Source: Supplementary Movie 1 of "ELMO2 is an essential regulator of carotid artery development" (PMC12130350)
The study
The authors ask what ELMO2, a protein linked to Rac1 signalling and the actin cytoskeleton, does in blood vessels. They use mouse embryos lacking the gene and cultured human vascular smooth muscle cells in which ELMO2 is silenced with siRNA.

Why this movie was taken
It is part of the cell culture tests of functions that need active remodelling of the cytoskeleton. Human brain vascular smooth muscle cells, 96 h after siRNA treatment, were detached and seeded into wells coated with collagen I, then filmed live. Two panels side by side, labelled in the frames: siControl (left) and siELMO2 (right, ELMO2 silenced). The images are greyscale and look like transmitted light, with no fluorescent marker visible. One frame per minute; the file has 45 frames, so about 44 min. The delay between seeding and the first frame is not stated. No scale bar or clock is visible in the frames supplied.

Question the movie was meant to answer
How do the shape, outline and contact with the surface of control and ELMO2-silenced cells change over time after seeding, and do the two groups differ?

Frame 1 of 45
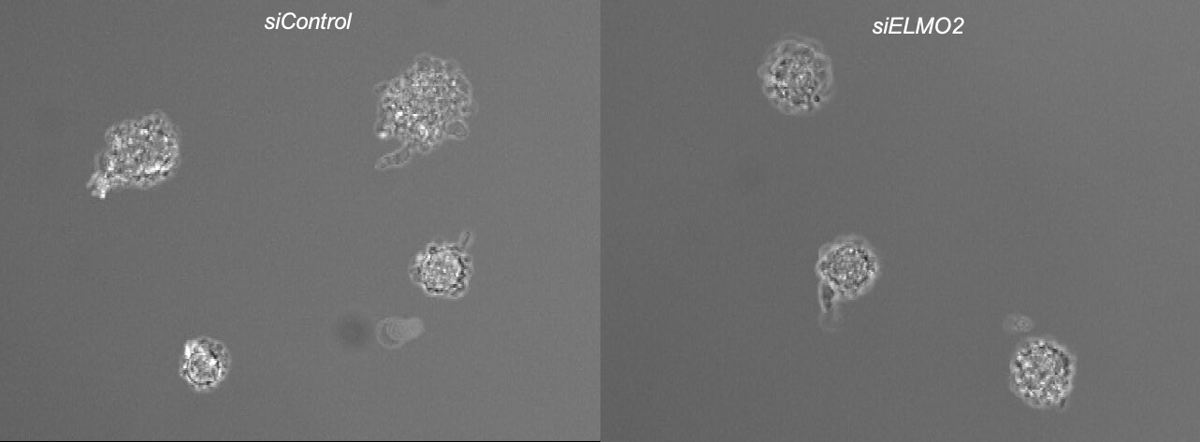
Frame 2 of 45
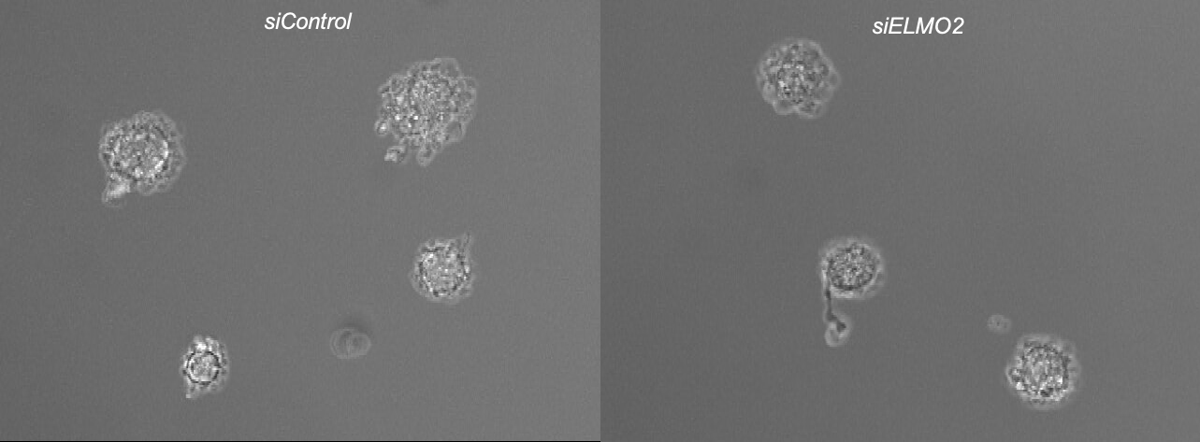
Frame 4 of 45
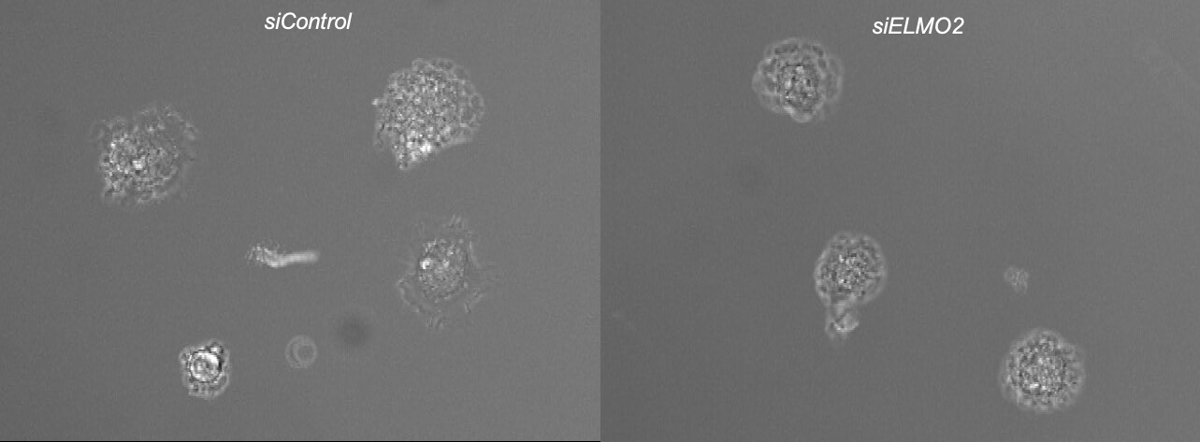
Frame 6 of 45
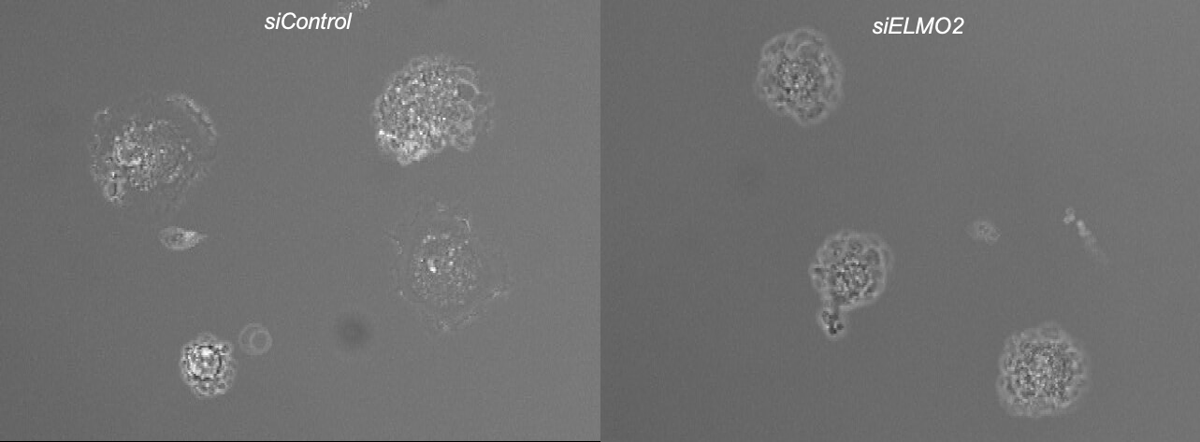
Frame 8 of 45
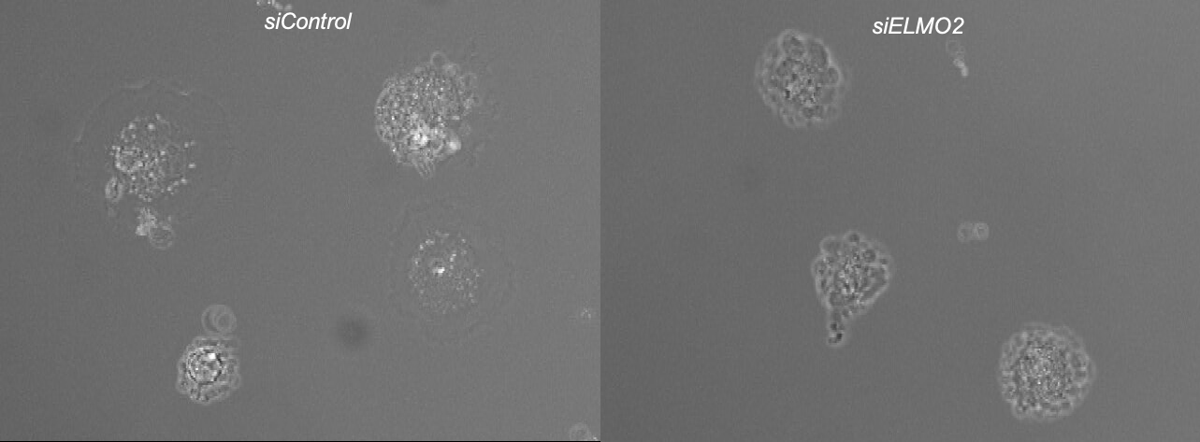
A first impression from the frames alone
The tail site left from detachment may become a lasting pole after spreading. Frames: in frames 1-2 the upper-left and largest controls carry a tail on their lower-left side. In the upper-left cell a bleb sits at about that site (frames 6-9), shrinks to a refractile spot by about frames 13-14, and the spot persists to frame 45. In the largest cell the same side is the last to flatten and holds the bright, changing cluster to the end. The middle silenced cell's tail is absorbed by about frame 12, yet its polygon keeps and later sharpens an apex in the same direction (frames 13-45). Inference: the tail may mark a uropod-like pole with strong contractility, stored membrane or weak membrane-cortex linkage, so a rounded cell keeps a memory of its axis, apparently with or without ELMO2. The notes treat the tail, cluster and tip separately. The mid-right control does not clearly fit: its small projection is upper right and its later bright spot is to the left.

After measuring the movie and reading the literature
Cell tails leave local marks, no shared pole
In 3 of 4 cells that landed with a small tail, something stayed on that side about 40 minutes later, but it was a speck in one, a bleb cluster in another and a corner in the third, the fourth cell did not fit, and no common lasting pole was found.

The tests the interpretation needs, markers for ezrin, myosin and membrane, local perturbation and many more cells, cannot be run here. The one test I could apply alike to every cell came out mixed, and one of four tailed cells goes against the claim.

Four of the seven main cells begin with a tail or projection. In 3 of 4 something later lies on that side. In the upper-left control a bleb replaces the tail and shrinks to a refractile spot followed to the last frame. In the largest control the tail side stays thick while the cell spreads from its upper right, and a bright, changing cluster remains to the end. In the middle silenced cell the tail tip keeps nearly the same place and ends as a corner. The mid-right control does not fit: its projection points up and right, while its bright spot is on the left, 95 degrees away.

These remnants are different things. The upper-left spot is inside the cell, with lamella all round, and a second granule lasts elsewhere. The silenced cell has other lasting corners with no tail, and a corner this close to a tail would arise by chance in 18-30% of cases. Only the largest control has a thick late side that resembles a rear, and one-sided spreading is common in replated cells.

To avoid picking a different feature per cell, I measured where image texture remained. Halfway through flattening, its direction lay 2, 16, 30 and 78 degrees from the tail (random p = 0.015, permutation p = 0.042). This favours a tail effect early on, but the silenced cell's bias was no larger than in cells without tails, so two controls carry it, and the rule was chosen after viewing. By the end the differences were 26, 36, 87 and 88 degrees and the agreement was no longer significant (p = 0.11; permutation 0.21). With hand-picked features, the three fitting tails all point lower left, so true pairing cannot be told from a shared direction.

The source paper shows delayed spreading and blebbing, not tail memory. The nearest opened paper describes retraction fibres as shape memory for respreading after mitosis; cells there stay attached. What is left as new is a question: does the tail side of a fully detached cell predict the last side to flatten? Cause is untested, and one tailed silenced cell says nothing about ELMO2.

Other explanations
A. Tail marks a contractile, uropod-like or weak-cortex domain that delays flattening (about 15%). For: two controls at 2 and 16 degrees at half-loss; largest control's cluster stays to frame 45. Against: mid-right control 78-95 degrees off; the uniform agreement weakens late (p = 0.11/0.21); upper-left spot is internal; silenced tip becomes a flat corner. Needs ezrin, myosin and membrane markers and local perturbation: cannot be run on this movie.
B. Chance plus choosing a different feature per cell (part of the favoured view; could account for most of the agreement, about even odds). Hand-picked features give random p = 0.023 but permutation p = 0.083; in the three fitting cells every permutation gives mean cosine 0.89-0.96. The uniform half-loss result (p = 0.015; permutation 0.042) speaks against pure chance but was post hoc and the permutation contrast comes from mid-right versus the rest.
C. Shared outside direction such as flow, tilt or illumination (about 10%). For: three tails all at -100 to -140; floating debris drifts. Against: mid-right tail points up; untailed cells at half-loss point at -29, +57 and -145 with weak bias.
D. Debris at the cited sites (under 5%): debris near two cells is separate from the cited spots.

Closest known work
Nearest: PMC7614879 (opened by passages): retraction fibres keep a memory of interphase shape and guide respreading after mitosis. Same: thin processes laid down before spreading shape it. Differs: fibres stay attached; no full detachment and replating.
PMC10165398 (opened): Accutase-detached HeLa leave retraction fibres whose adhesions slip; ROCK and ERM activation. Differs: passages do not follow the tail site after replating.
PMC3426669 (opened): an actin/moesin-rich apical bud during replating, lasting until flattening. Differs: not tied to a detachment tail; possible identity of the mid-right spot (inference).
PMC4807848 (opened): excess membrane stored in bleb-like protrusions after rounding; no axis memory in the passages read.
PMC6310885 (opened): isotropic and anisotropic spreading after plating.
Left as new: only the untested question whether the tail side of a fully detached cell predicts the last side to flatten. Ten searches (15-17, 21-24, 28, 29, 33), titles and openings, found no such test; absence from these searches is not proof.

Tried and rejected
Automatic tail segmentation usable only in frames 1-2. Silenced-cell outline fails near frames 40-43 and merges with the adjacent round body from frame 16; tip re-measured in a window. Texture direction as a common pole: follows tail at half-loss in two controls, not late; wanders from -49 to -139 in the upper-left control and is flat in the silenced cell. ELMO2 independence dropped: one tailed silenced cell. Uropod/ezrin search returned only leukocytes and amoebae.

